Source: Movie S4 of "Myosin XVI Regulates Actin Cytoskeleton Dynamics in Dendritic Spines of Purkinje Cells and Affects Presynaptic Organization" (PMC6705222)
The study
The authors culture mouse cerebellar neurons, express fluorescent proteins only in the Purkinje cells, and use photobleaching of GFP-actin to test what myosin XVI and other actin regulators do in dendritic spines.

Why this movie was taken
It is an example of the photobleaching (FRAP) assay used throughout the study. It shows dendrite branches of a live cultured Purkinje cell at 14 days in vitro, expressing GFP-actin (shown here in grey) and a red volume marker (not shown). The genotype of this example cell is not stated. Green circles mark the spines targeted with a 405 nm laser; three are visible. By the methods, five frames are recorded before bleaching, which takes about 2 s in total. Single panel, spinning disk confocal, one frame per second; the printed clock (min:sec) runs from 00:00 to 02:29. Scale bar 2 µm.

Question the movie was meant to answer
How does the GFP-actin signal in the circled spines behave over time around the laser bleaching, compared with spines that were not targeted?

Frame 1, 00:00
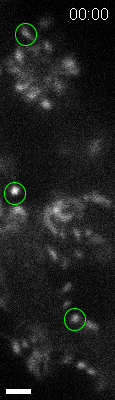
This Purkinje cell concentrates actin in its dendritic spines, the small protrusions that receive excitatory synapses, and at this moment, before bleaching, that enrichment is intact. GFP-actin gathers in compact puncta well under a micrometre to about a micrometre across, most likely spine heads, while the shafts between them are so dim that the branches can hardly be traced. The three targeted spines all carry signal: the middle one is a bright, compact head, the lower one is intermediate, and the upper one is fainter and elongated. These differences may reflect actin content, spine size or focal depth. Larger curved structures near the middle spine could be cortical actin or overlapping spines; one plane cannot tell.

From other work, spine actin is a steady state: filaments add ATP-actin mainly at barbed ends, age, and are disassembled by cofilin, while monomers exchange with the dendrite through the neck. In hippocampal spines the barbed ends appear to lie throughout the head, not only at its tip [PMC2771285]. A constant punctum can therefore hide rapid turnover. Bleaching will destroy fluorescence, ideally without removing actin, so any return must come from unbleached GFP-actin entering and incorporating into filaments. Its speed would report mainly filament turnover, and a lasting deficit a stable pool. Untargeted spines provide the control for imaging fade, focus drift and movement.

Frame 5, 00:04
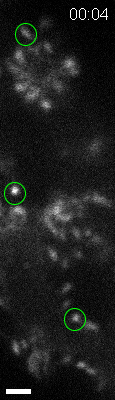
The spines keep their actin enrichment through these four seconds. The three targeted heads hold their position and shape, as do their untargeted neighbours, and no spine visibly grows or retracts. The whole field dims by about 4% in the first two to three seconds, with the targeted heads losing 4 to 7%, and then holds level. Because spines and diffuse background dim together, the excitation light is the likely cause: GFP can enter a reversible dark state within seconds of imaging [PMC4169462]. Actin-driven head motility has been seen in other neurons over seconds to minutes, so this short window cannot exclude slower remodelling.

This near steadiness fits balanced filament assembly and disassembly, but it would look the same if the filaments were hardly turning over, because labelled subunits entering and leaving cancel out. Only marking a subset of the actin can separate the two. By the clock these are the five pre-bleach frames, and they show no focus drift, so an abrupt loss confined to the circled spines next could be attributed to the laser.

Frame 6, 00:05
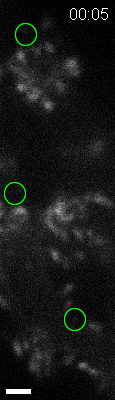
The laser has destroyed GFP fluorescence in the three targeted spines, whose heads drop to near background between consecutive frames, while most untargeted spines keep about four fifths of their signal. That contrast rules out a general loss of spine actin. The bleaching is not perfectly confined: the spine about 1.6 µm from the lower target falls to roughly 45%, so actin just outside that circle was partly bleached too. Elsewhere spines and diffuse background dim alike by about 20%, which points to the light or the fluorophore rather than to actin. The upper and middle parts of the field also shift by about 0.1 µm, too little to carry the heads out of the circles.

The filaments are probably still there, carrying dark GFP; without the volume marker, this channel cannot prove that the spines are intact. Bleaching takes about 2 s, so the one-second clock step may understate the real gap. In other neurons, unbound monomers pass through the neck in under a second [PMC4122166], so the near absence of signal suggests that little of the spine's actin is freely diffusing, or that the nearby shaft was bleached too. This is the zero point for recovery.

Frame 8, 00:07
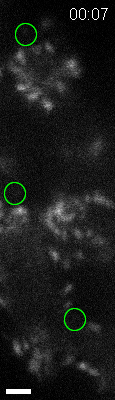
The bleached spines have not regained visible GFP-actin two seconds on: all three targeted heads stay at background, with nothing above noise. Untargeted spines meanwhile rebound from about four fifths to nearly all of their earlier signal. The diffuse background rebounds with them, so this is probably GFP leaving a reversible dark state, known to happen within seconds [PMC4169462], or a brief lighting change, not actin exchange. The partly bleached neighbour of the lower target does not share in full: it remains near half, so its loss is real bleaching.

The missing fast phase in the targets is informative, because the field-wide rebound would if anything have favoured a return. In other neurons only about 12% of spine actin is monomer, and it exchanges in under a second [PMC4122166]; even that much is not evident here. Most of the actin is therefore probably in filaments, whose dark subunits must leave before bright ones can replace them. A narrow neck or a bleached patch of shaft could also delay supply. Two seconds is too short to separate slow turnover from a stable pool.

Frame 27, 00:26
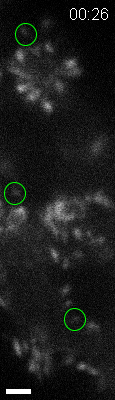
The bleached spines have begun to replace their dark actin with fluorescent subunits. A faint GFP-actin patch emerges from noise in the middle head by about 00:13 to 00:16, and the dimmer upper and lower heads return alongside it: each has regained about a tenth of its lost signal by about 00:15 to 00:17 and about a fifth by 00:26. All three remain far dimmer than before bleaching. The signal reappears close to where the heads had been, so these spines probably survived the laser and stayed connected to the dendrite.

Most untargeted neighbours have been level since about 00:10, which argues against a focus change. A gradual rise over many seconds fits filament turnover better than free diffusion: dark subunits probably leave ageing filaments while bright monomers entering through the neck add at barbed ends. Slow resupply from a partly bleached shaft could contribute. In hippocampal spines, the dynamic actin turns over with a time constant under a minute [PMC4122166], so incomplete recovery at roughly 20 s is expected and does not yet reveal a stable pool.

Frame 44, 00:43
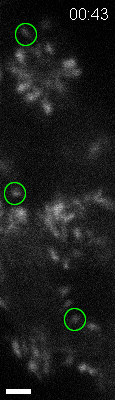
The bleached spines keep exchanging dark actin for fluorescent subunits, and the new GFP-actin fills the old architecture as it returns. By 00:43 the middle and upper heads have regained about 40% of their lost signal and the lower head about a third. The middle head looks more compact only because it is brighter: its width, close to half a micrometre, has stayed the same since the signal first became measurable. The upper spine is again an elongated streak like its pre-bleach form. This suggests that bright subunits are joining an actin network that kept its shape while its subunits were being replaced, or simply filling a membrane that sets the shape.

About 38 s after bleaching, all three are still dimmer than before, so the remaining deficit could be slowly cycling filaments, a stable pool, or too few bright monomers nearby. The middle spine looks furthest along mostly because it started brightest; its fractional recovery is similar to that of the upper spine.

Untargeted spines stay about as bright, so focus is an unlikely cause. The curved structure beside the middle target becomes shorter and less ring-like, perhaps from local actin rearrangement or a slight shift in depth.

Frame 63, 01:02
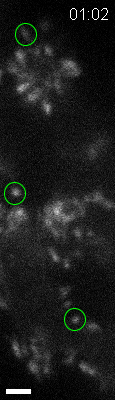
The bleached spines keep swapping dark actin for fluorescent subunits, and the middle one now pulls ahead. Its head climbs from about 40% to 60% of its lost signal by 01:02, while the upper and lower heads both reach a little under half. The lower head now stands out as a compact punctum, but it has been recovering steadily since about 00:15 and has only now risen clearly above its surroundings. The middle head is comparable to some untargeted neighbours, whereas the upper spine stays a faint streak, having started faint.

Nearly a minute after bleaching, this gradual gain points to a large share of spine actin in filaments that turn over within tens of seconds, probably by barbed-end addition balanced by disassembly. The faster gain in the middle head could mean quicker turnover or better monomer supply; around the lower head, actin was partly bleached too. Any stable pool must be judged from a plateau, which is not yet evident.

Untargeted spines keep similar brightness but not fixed shapes: a two-lobed head in the upper cluster becomes rounder, and the gap between two puncta near the bottom partly fills in. This could be actin-driven head motility or slight defocus. The large curved structure stays shorter than at the start.

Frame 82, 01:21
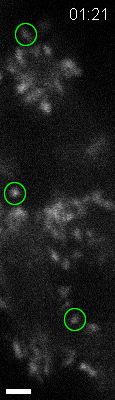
Actin replacement is slowing, first in the middle spine. Its head holds at about 62% of its lost signal, while the upper spine still gains, from about 49 to 57%, and the lower from about 47 to 52%. None of the three loses its regained GFP-actin. In the middle head bright subunits probably now enter and leave at more nearly equal rates, as expected once the faster-cycling filaments have exchanged most of their dark subunits; the other two are still exchanging.

About 76 s after bleaching, the middle head gives the first hint of a plateau, but not yet proof of a stable pool. Untargeted spines sag to about 87% of their starting signal between about 01:10 and 01:21, and the large curved actin structure beside the middle spine also looks softer and a little dimmer, so a small depth change or mild imaging fade could be hiding a slow remaining gain. Any deficit must be judged against those spines.

The neighbours mostly keep their places. The lowest head of the upper cluster becomes rounder, perhaps through actin-driven remodelling or slight defocus.

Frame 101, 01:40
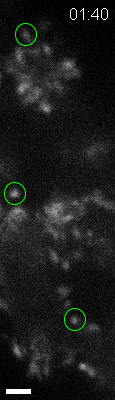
The middle spine now looks close to steady state, with GFP-actin entering and leaving at nearly equal rates, while the other two bleached spines are still taking up fluorescent subunits. The middle head stays a compact punctum near 64% of its lost signal. The upper streak brightens clearly, from about 57 to 67%, and the lower head rises from about 52 to 57%. Untargeted spines also recover from 87 to about 93%, so much of the lower head's gain may be a return of focus; the upper spine's gain is larger than that.

About 95 s after bleaching, the spines therefore do not plateau together. The middle head's fast-cycling filaments have probably exchanged most of their subunits, whereas slower turnover or slower monomer supply may be extending recovery in the upper one. Whether a stable pool remains is still open.

Untargeted spines keep their places. The two puncta near the bottom separate again, so their blurring was not lasting fusion. In the upper cluster, one head now appears as a small ring with a dim centre, perhaps through subtle actin remodelling or a slight depth change.

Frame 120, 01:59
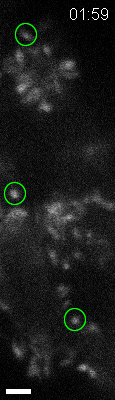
The bleached spines now all hold their regained GFP-actin close to steady state, with labelled subunits probably entering and leaving at nearly equal rates. About 114 s after bleaching, the middle and upper spines sit near 65% of their lost signal and the lower near 60%, with no sustained gain in any of them across this interval. The upper spine looks clearer as an oblique streak because its signal is slightly more concentrated, not because it holds more. Untargeted spines average about 95% of their start, so fade accounts for little of the missing third. From other work, a slow actin pool in spines exchanges over about 17 minutes [PMC4122166] and would look like a lasting deficit here, but a partly bleached local supply or a change in depth could contribute.

Untargeted actin structures keep their places while changing form. The rounded structure beside the middle target flattens into a cap-like band from about 01:50, the lowest head of the upper cluster spreads sideways, and a short bar in the large cluster to the right of the middle target begins to brighten at one end. Such changes fit actin-driven head motility, or slight shifts in depth.

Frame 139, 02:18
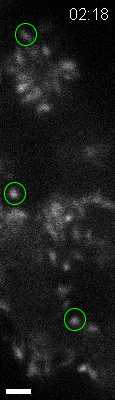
The bleached spines stay near steady state, with bright and dark actin subunits probably now entering and leaving in almost constant proportion. About 133 s after bleaching, all three lie close together, at about 58 to 63% of their lost signal: the middle head is down slightly from about 64%, the upper streak also ends a little fainter, and the lower head is up slightly from about 59%. Such small opposite drifts fit changes in depth or shape better than a common change in turnover. Untargeted spines diverge too, some dimmer and some brighter, while the diffuse background holds, so focus and shape limit the precision more than imaging fade does. A small remaining gain cannot be excluded.

Untargeted spines remain in place while their actin changes shape. In the large cluster to the right of the middle target, the bar that had begun to brighten condenses gradually into a compact bright punctum, more intense than the large head beside it from about 02:08 and still present at 02:18. This may be local actin reorganisation within a spine head, or a head tilting or moving into focus. The cap-like band beside the middle target keeps its flattened form.

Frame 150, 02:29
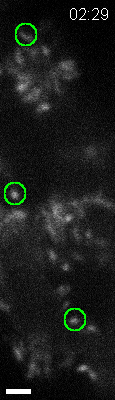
The bleached spines end the recording near steady state, their GFP-actin signal probably maintained by balanced subunit entry and loss. About 144 s after bleaching, the middle and upper spines hold roughly 55% of their lost signal, a little less than before, and the lower about 60%; untargeted spines average about 89% of their start. Over the whole movie, abrupt loss in the targeted spines, no visible return within 2 s, half of the eventual recovery by about 25 to 35 s after bleaching and then a plateau fit an actin network that is mostly filamentous and turns over while the spine persists. Allowing for the untargeted spines, about a third of the signal is still missing. That could be a stable pool, but it could also reflect bleached local supply or depth change; in cultured hippocampal spines recovery was near 80% or 50% depending on contact with astrocytes [PMC4736993]. With no genotype stated, this example says nothing about myosin XVI.

Untargeted spines keep their places, though individual heads now range from about 70% to over 100% of their starting signal. The cap-like band beside the middle target persists and narrows slightly, and the bright punctum in the large cluster persists, so neither was a momentary flicker.

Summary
This Purkinje cell concentrates actin in its dendritic spines, where, from other work, filaments add subunits mainly at barbed ends and lose them through disassembly. From 00:00 to 00:04 the spines keep their shape and nearly all their signal, which alone cannot reveal turnover. At 00:05 the laser has destroyed GFP fluorescence in three spines, probably leaving dark actin in place; the whole field dims by about a fifth and rebounds within about 4 s, while one spine beside the lower target loses about half its signal to stray bleaching. At 00:07 the targets remain at background, so little of their actin is likely to be freely diffusing monomer, unless the nearby shaft was bleached too. Fluorescent subunits then replace dark ones in all three spines in parallel: about a fifth of the lost signal is back by 00:26, a third to two fifths by 00:43, and half to three fifths by 01:02. The middle head levels off from about 01:02, the upper and lower heads only from about 01:40, and all end at 55 to 60%. Untargeted spines keep their places while their actin changes shape. The spines thus appear to persist while their actin subunits are exchanged.

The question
The circled spines lose nearly all GFP-actin signal between 00:04 and 00:05, show none above noise at 00:07, and regain half of their eventual recovery by about 25 to 35 s after bleaching. They then level off at about 60% of their starting brightness, or about 65% allowing for untargeted spines. Untargeted spines dim briefly by about 20% at 00:05, recover within seconds, and end at about 89% on average, individually about 70% to over 100%. The diffuse background holds steady after 00:10, so depth and shape changes probably matter more than imaging fade. The movie answers the qualitative question clearly. The missing third could be a stable pool, since slow spine actin exchanges over about 17 minutes in other neurons [PMC4122166], but partly bleached supply or defocus could add to it; more spines are needed. With genotype unstated, it cannot show what myosin XVI does.

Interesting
First, recovering actin has its former arrangement from the time it can be measured: the middle head keeps the same half-micrometre width and the upper spine is an oblique streak throughout. Subunits may turn over within a lasting scaffold, or the membrane may simply set the shape. Confidence is moderate; super-resolution FRAP with a membrane marker could test this.

Second, untargeted actin changes form: the large rounded structure flattens into a band from about 01:50 and stays so, and a bar in the large cluster condenses into a bright punctum between about 01:50 and 02:16. This could be head motility or depth change. Confidence is low; fast z-stacks with the volume marker, with and without an actin-assembly inhibitor, would distinguish them.

Third, the middle head recovers faster than the other two after about 00:45 and plateaus sooner, although all three end at similar fractions. Because these are fractions of each spine's own signal, starting brightness alone does not explain it. Spines may differ in turnover, neck supply or nearby bleaching; around the lower head, a neighbouring spine was partly bleached. Confidence is low with three spines; compare recovery curves with neck dimensions, and bleach a freely diffusing fluorescent protein to measure neck exchange.

